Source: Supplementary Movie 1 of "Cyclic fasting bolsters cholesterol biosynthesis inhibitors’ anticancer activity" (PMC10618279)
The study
The authors test how fasting, or culture conditions that mimic it, and approved drugs that inhibit cholesterol biosynthesis act on cancer cells, tumour organoids and mouse tumours, alone and combined.

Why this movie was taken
It follows patient-derived colorectal cancer organoids (line OMCR15-045TK) embedded in Geltrex drops. Six panels, one representative well each. Top row, standard medium: CTRL (untreated), TRB (terbinafine 20 µM, a squalene epoxidase inhibitor), CTZ (clotrimazole 15 µM, a 14α-demethylase inhibitor). Bottom row, fasting-mimicking medium (culture medium diluted 1:10 in DMEM/F12 without B27 and EGF): Starvation, Starv+TRB, Starv+CTZ. Greyscale images from a JuLI Stage live imager; no fluorescent marker is mentioned. 26 frames; the small printed clock appears to run from 0 to about 150 h (about 6 h per frame), although the supplement says imaging was three times a day and the paper gives 192 h of treatment. Each panel has a scale bar, but its value is not legible.

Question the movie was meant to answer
How do the size, number and appearance of the organoids change over time in each of the six conditions?

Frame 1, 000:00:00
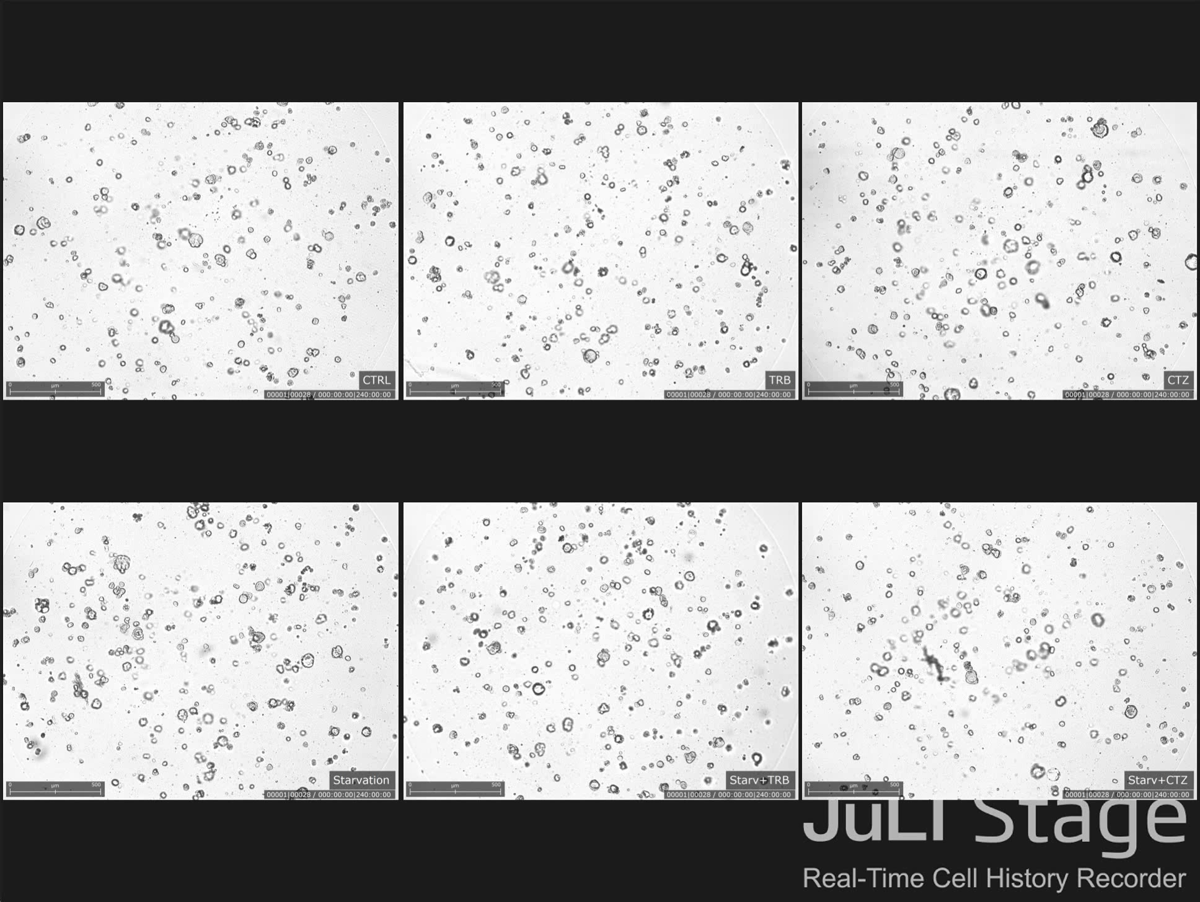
Each well holds colorectal cancer organoids, clusters of a patient's tumour epithelial cells suspended in Geltrex, a basement-membrane-like gel that supports their adhesion and polarity. In culture, such cells typically divide and form cysts or compact, folded masses, driven by growth-factor signals such as EGF and by the nutrients and B27 in the medium. Growth also requires new membrane, and so cholesterol, which cells either take up or synthesise. Terbinafine blocks squalene epoxidase; clotrimazole acts further along, at lanosterol 14α-demethylation. The diluted medium withdraws growth factors and supplements, so the experiment asks whether starved organoids can still tolerate losing sterol synthesis, their probable fallback when external lipid is scarce.

At time zero the six populations look alike, including in density: each field holds roughly 140–165 small, mostly rounded organoids at several depths in the gel, some with a bright centre inside a dark rim and a few larger, lobed multicellular ones. Against the 500 µm scale bar most are roughly 30–60 µm across and the largest about 80–100 µm. A bright centre could be an early lumen or just refraction. No treatment effect is evident yet, and no well starts with a clear handicap, though each is best judged against its own start.

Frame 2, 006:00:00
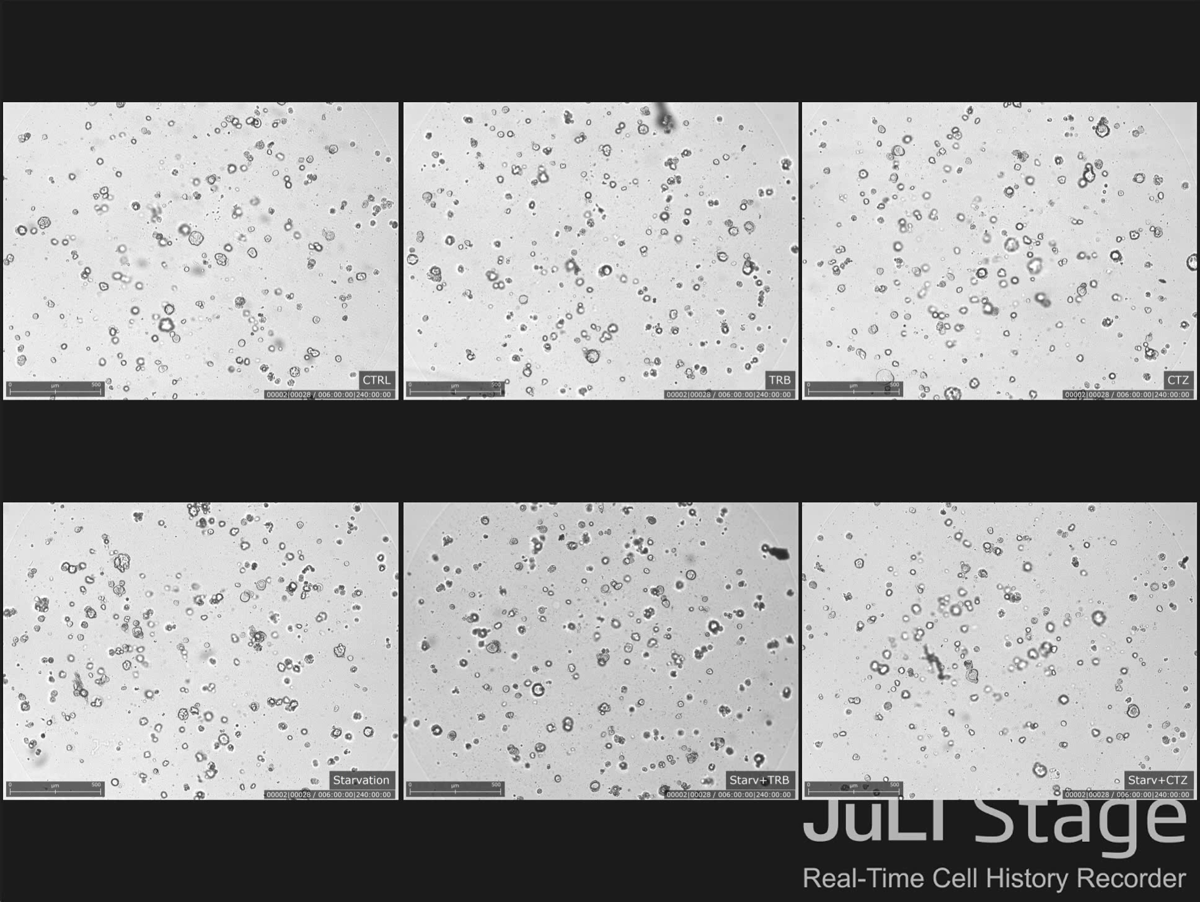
Most organoids have scarcely changed in six hours: in all six wells they can be matched in the same places and at nearly the same size, so the gel holds them and neither general growth nor widespread loss is evident. That is too short for most tumour cells to complete a division. Blocking sterol synthesis probably also acts slowly, because existing membrane cholesterol and stored esters buffer the cells, while falling sterol typically activates SREBP2, raising uptake and synthesis enzymes.

Single organoids do change. In Starvation one of the largest cysts, right of centre, loses its bright interior and shrinks to a compact, grainy body, most simply a lumen that has leaked or collapsed. In Starv+TRB such losses are commoner: about a third of its larger organoids still show a bright centre, against roughly half or more elsewhere, and several look darker and more lobed, though a prominent thick-rimmed one keeps its ring. This could be early rounding of stressed cells and loss of epithelial cohesion, but this well is also dimmer, so the change is not yet evidence of death; a cyst can empty while its cells live.

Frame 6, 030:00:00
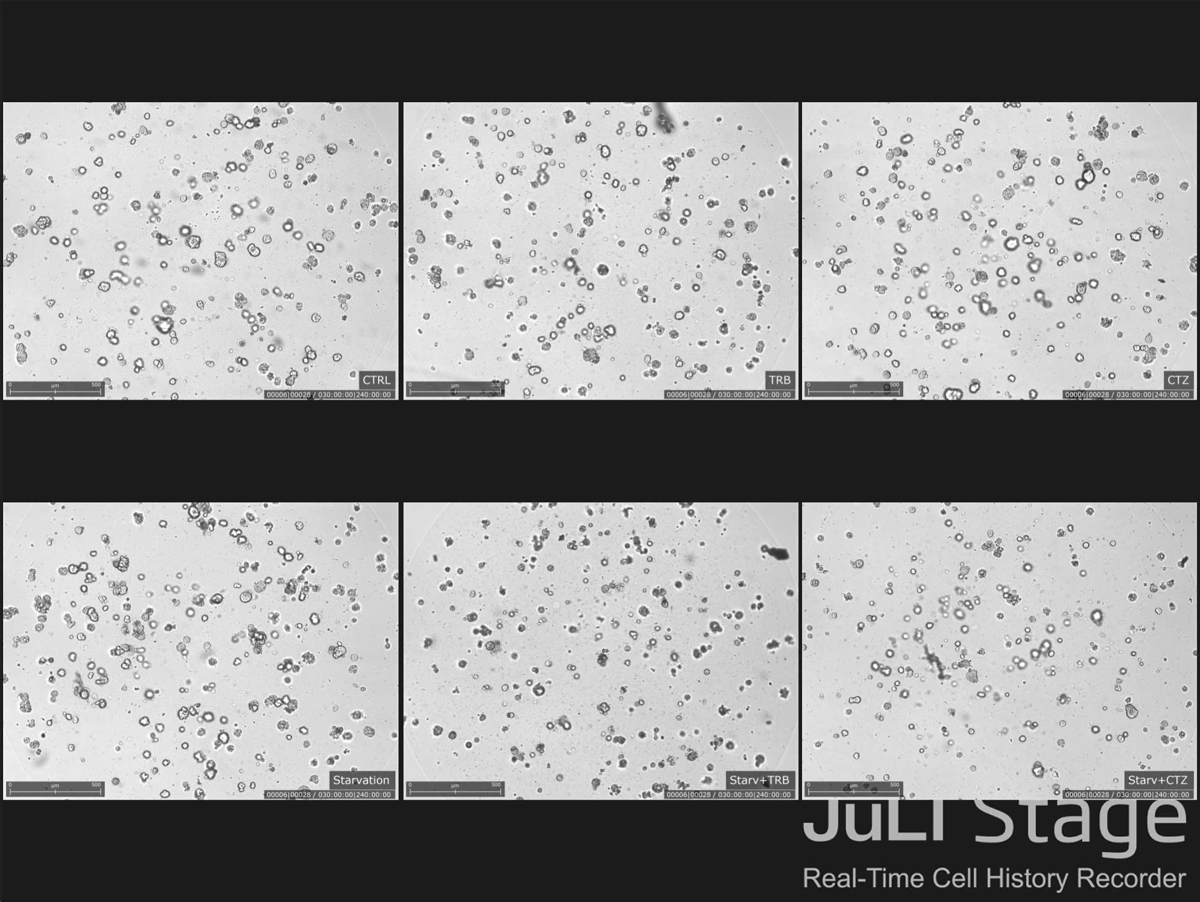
By 30 hours the organoids have begun to diverge. In CTRL, Starvation and CTZ the area they cover is up by roughly a quarter to a third since 6 hours, so growth probably continues there. Starved cells may still be living on residual nutrients, reserves and their own sterol synthesis. The starved cyst that collapsed early has become a grainy body that is enlarging again, and some CTRL, TRB and CTZ cysts also turn into grainy masses that persist or grow, so losing a ring is not itself a sign of death. Colorectal organoids vary between cystic and solid forms (PMC9170716).

Starv+TRB organoids instead gain no area, and more of them become dark, compact and knobbly; the prominent thick-rimmed one gradually shrinks. Because this persists after the well brightens, dimness cannot explain it all. Probably the cells are rounding up and losing epithelial cohesion, through sterol shortage, squalene build-up or off-target stress, but without a viability marker death is unproven.

TRB alone is slower than CTRL, at under a fifth. Starv+CTZ organoids mostly keep their rounded form but barely grow, and a few, including a pair near the top, have already broken into grainy clumps: arrest in most, breakdown in some.

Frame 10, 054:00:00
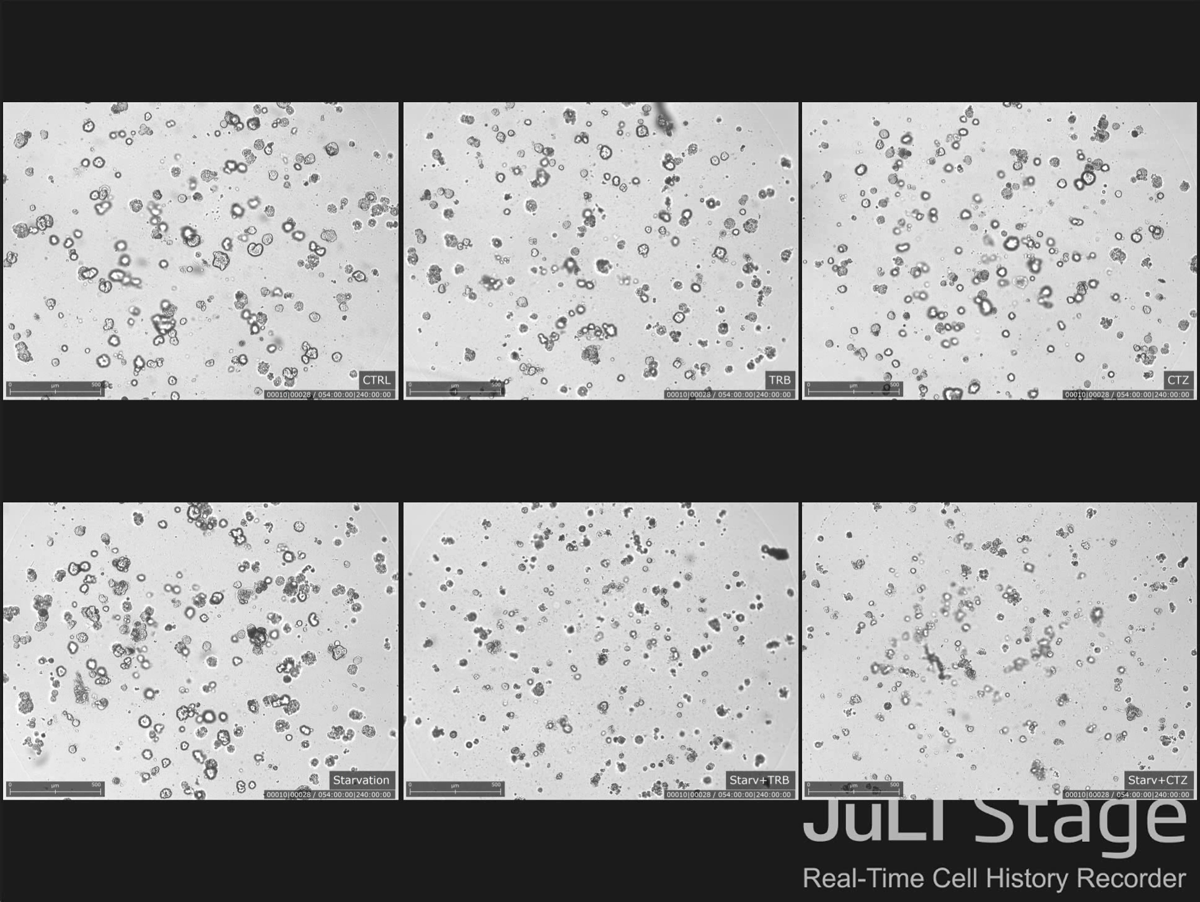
In Starv+CTZ the breakdown that had touched a few organoids now spreads through the well. Many ringed organoids lose their clear outlines and turn small, grainy and irregular; losses are staggered, but a single organoid can go quickly, as when large, still-rounded cysts in the lower part of the well break into clumps within about 12–24 hours. Starv+TRB organoids stay small, dark and knobbly with no recovery, and the prominent ringed one is now a compact dark body. Two inhibitors acting at different sterol steps therefore harm starved organoids, clotrimazole later. This fits cells that, short of external lipid and growth signals, exhaust their sterol reserves, though shared off-target stress is possible and death remains unproven.

CTRL organoids keep enlarging, and some open into wider, thin-rimmed, cyst-like bodies, consistent with division and probably lumen expansion. Starvation organoids enlarge almost as fast, covering nearly a third more area than at 30 hours, although some crowded clusters darken, perhaps from thickening cell masses or accumulating dead cells. TRB organoids grow by about a fifth, so that drug alone slows rather than stops them; many CTZ organoids keep their rings but gain least among the wells still growing clearly.

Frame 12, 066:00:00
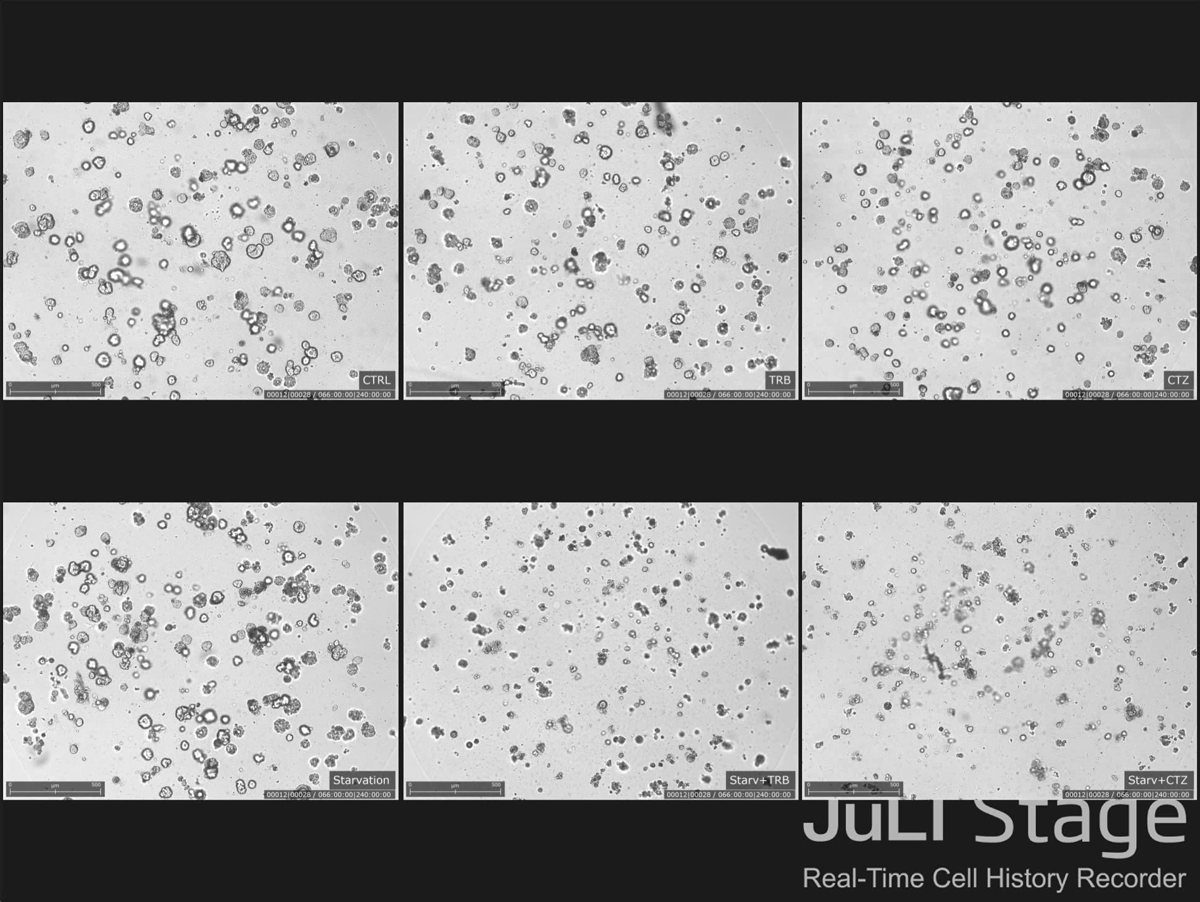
Growth and decline both continue slowly over these twelve hours, with no well reversing course. CTRL organoids cover about a seventh more area, several becoming wider, grainy, many-celled bodies. Starvation organoids gain about an eighth, with some rings widening and clusters growing more lobed. Starved cells still growing at 66 hours suggests they are not simply running down stores: DMEM/F12 still supplies glucose and amino acids, and colorectal tumour mutations often reduce dependence on EGF, though this line's genotype is not given. Making their own sterol may be part of what sustains them.

TRB organoids gain about a tenth, close to the starved rate, so terbinafine by itself leaves proliferation largely running. CTZ organoids gain only a few per cent and many hold their rings, consistent with slowed growth in rich medium.

Starv+TRB organoids stay small and dark as a population; the formerly prominent ringed one now loosens further into a knobbly cluster, while a few rings remain. In Starv+CTZ a few more outlines fade into grainy clumps. The gel keeps these remnants in place, so organoid number alone would overestimate survival if the cells are dead, which these images cannot establish.

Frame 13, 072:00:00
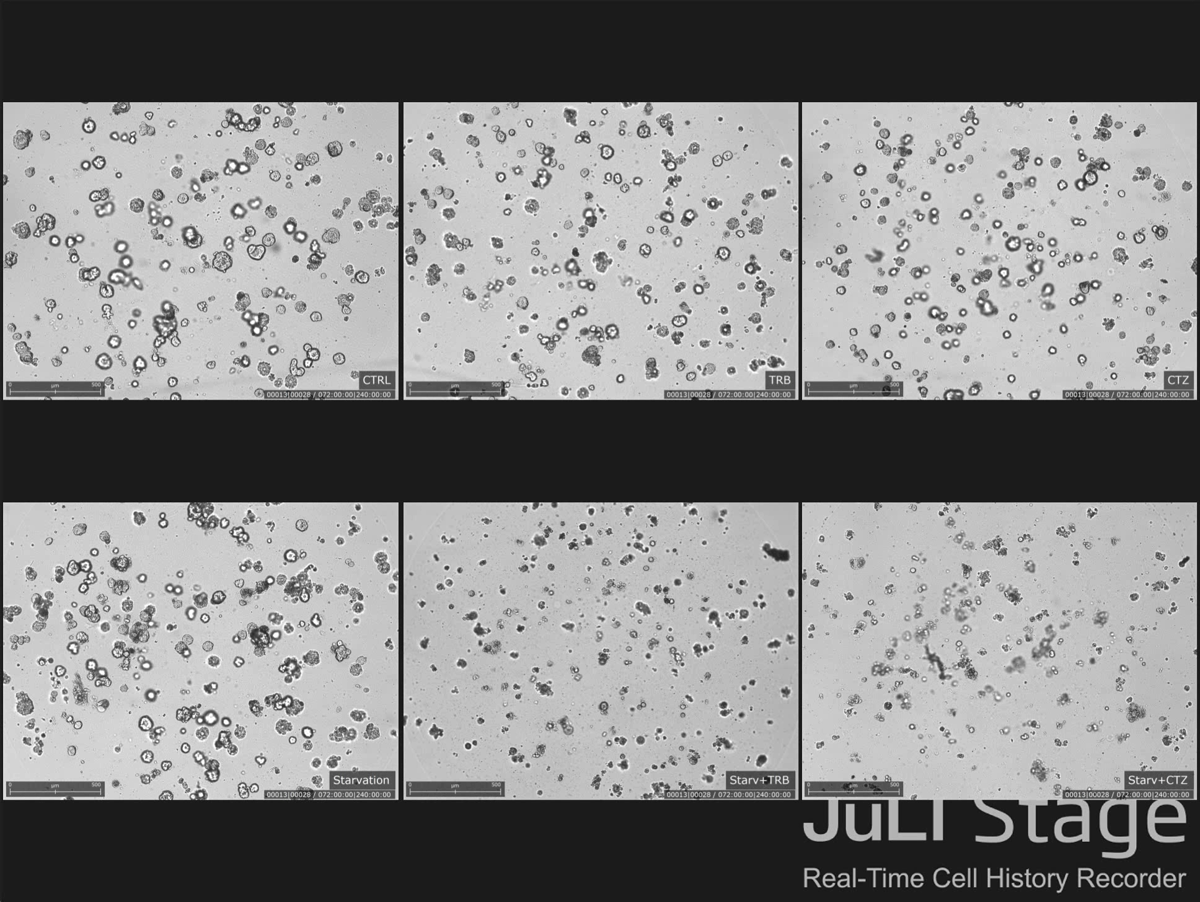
The organoids changed little over these six hours, and the contrast between wells persists. CTRL and Starvation organoids keep their broad, grainy or ringed bodies, with an apparent gain of about a twentieth in area, close to frame-to-frame variation; six hours is shorter than most tumour cell cycles. TRB and CTZ organoids also hold their form in rich medium, probably because its supplements and growth signals partly offset the sterol block.

All six wells dim and shift slightly together, and a loose shadow over the TRB well has gone, so the plate was probably handled, perhaps to renew medium and drug. If so, starved organoids are being resupplied and treated ones re-dosed, which would bear on any reading based on exhausted nutrients.

Starv+TRB organoids can be matched almost one-to-one, still small, dark and knobbly; their slightly darker look comes from this dimming, strongest in their well, not from new damage. The few that keep a ring neither expand nor visibly collapse. Starv+CTZ clumps likewise neither recover nor clearly fragment further. If many of these cells are dead, the gel would hold them, and a tumour-cell-only culture probably lacks macrophages to clear them. A lasting, non-dividing arrest would look similar.

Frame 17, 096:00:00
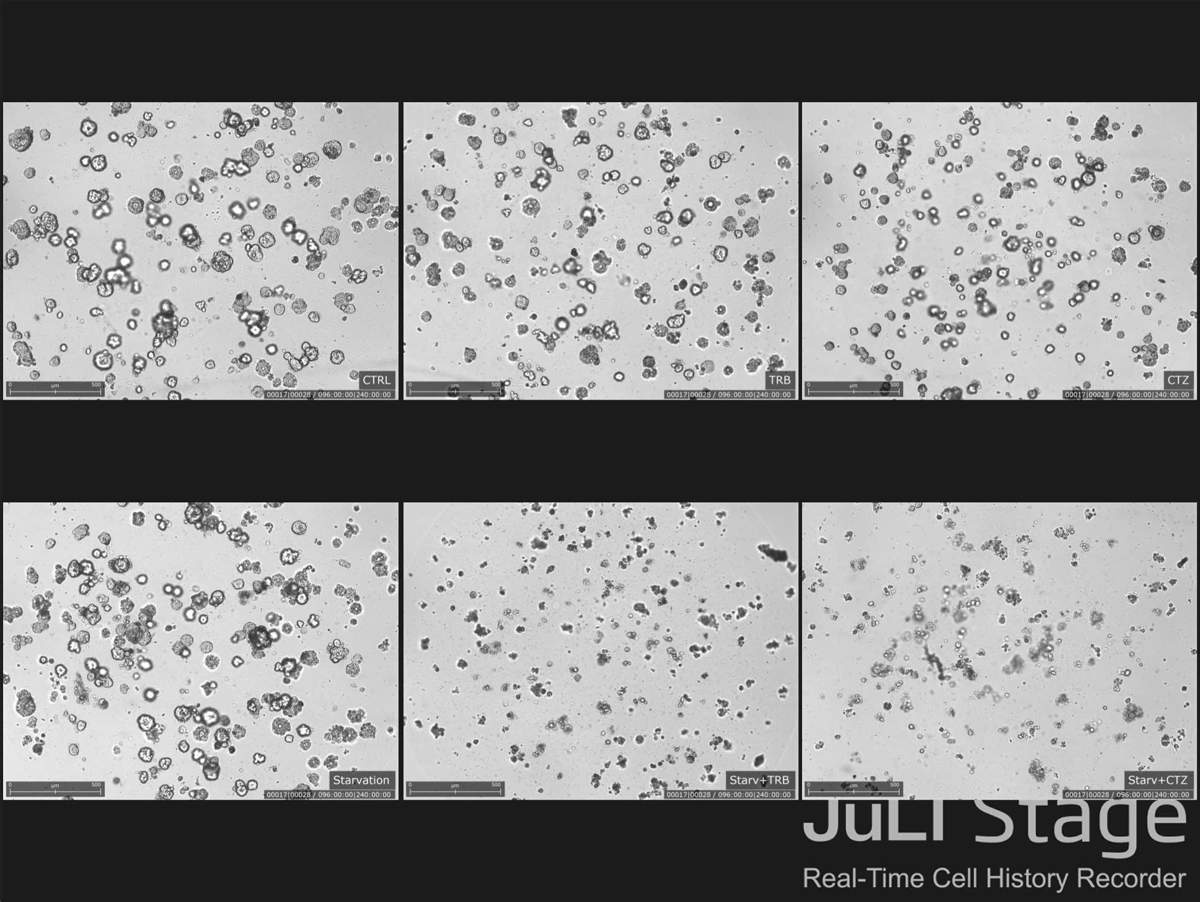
The last larger ringed organoids in Starv+TRB have given way since 72 hours. A distinct ring below the middle of the well darkened first and was a knobbly clump by about 84 hours, without recovery even though the well brightened; only a few small rings remain. This staggered loss suggests organoids differ in sterol reserves, drug exposure or stress tolerance, and that once a threshold is crossed, the epithelium loses cohesion. Late apoptosis or necrosis would fit, but remains unproven. Starv+CTZ organoids stay grainy and fragmented, without regrowth.

Starvation and CTRL organoids each cover about a fifth more area than a day earlier, becoming broader, lobed or thick-walled. Diluted medium alone therefore still supports growth at four days, which makes simple nutrient exhaustion a poor explanation for the combined-treatment collapse. TRB organoids gain almost as much, some with scalloped rims, so in rich medium terbinafine is only a mild brake at this stage. CTZ organoids gain less than half of that; many remain small and rounded, but a large cyst at the lower edge of the well darkens and loses its clear interior, so clotrimazole alone is not entirely without visible cost.

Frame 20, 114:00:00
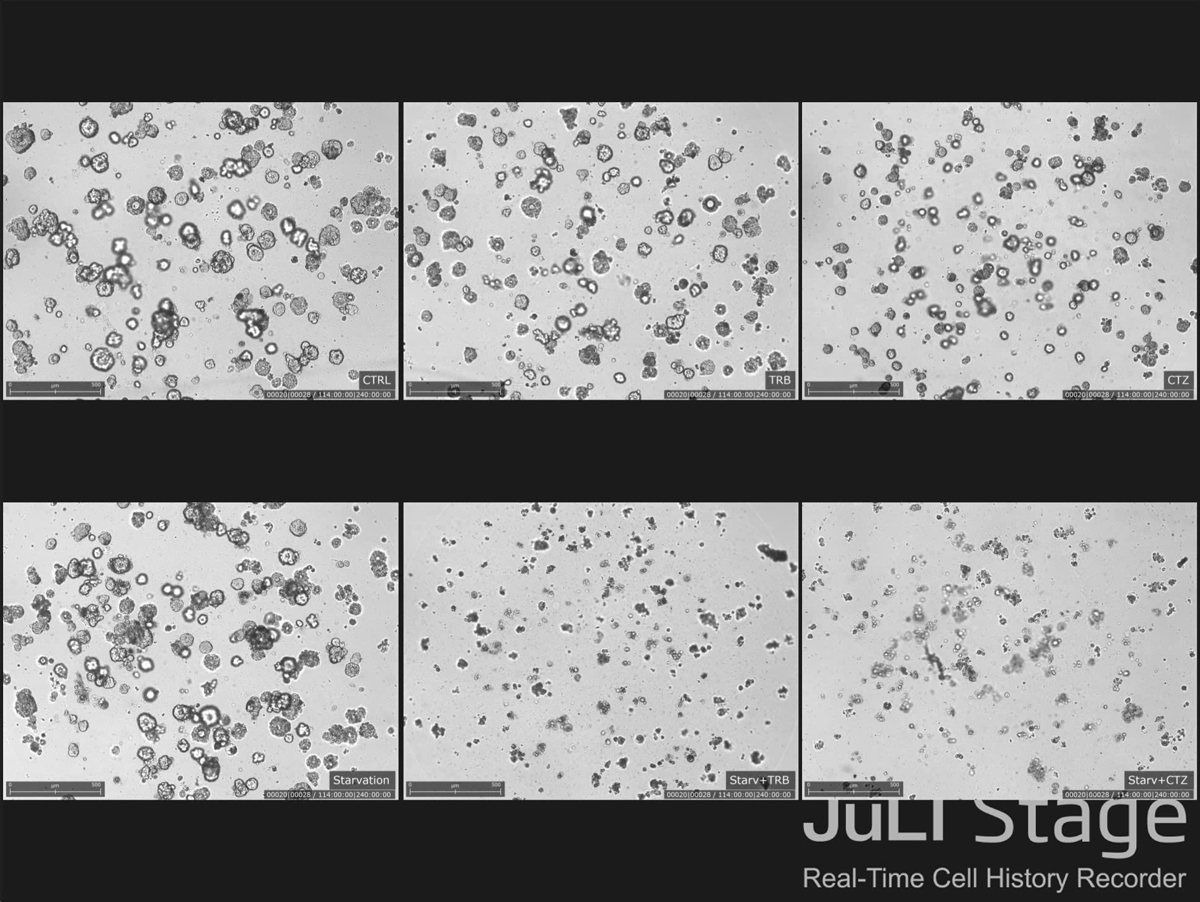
Organoids in CTRL, Starvation and TRB keep growing over these 18 hours, adding bulk at existing sites. In CTRL, where they cover about a sixth more area, a thick-rimmed cyst near the lower edge widens gradually and several grainy bodies broaden. In Starvation, many organoids become broader, grainier and more lobed, and crowded neighbours close the gaps between them. Continued division probably drives this, with cells piling into thicker masses as well as lining cysts. Touching organoids may be fusing, but could simply overlap at different depths. Darker crowded centres could also contain dying cells.

TRB organoids gain about an eighth, matching Starvation, and one compact body right of centre widens into a thick-walled cyst with a bright centre, probably an opening lumen. CTZ organoids gain only a few per cent and more of them look dark and solid than ringed, so clotrimazole in rich medium now looks much the stronger brake.

Starv+TRB and Starv+CTZ remnants stay almost unchanged, with no regrowth. Their lack of recovery fits death or deep arrest. The widening contrast now comes mainly from growth elsewhere, not further collapse here.

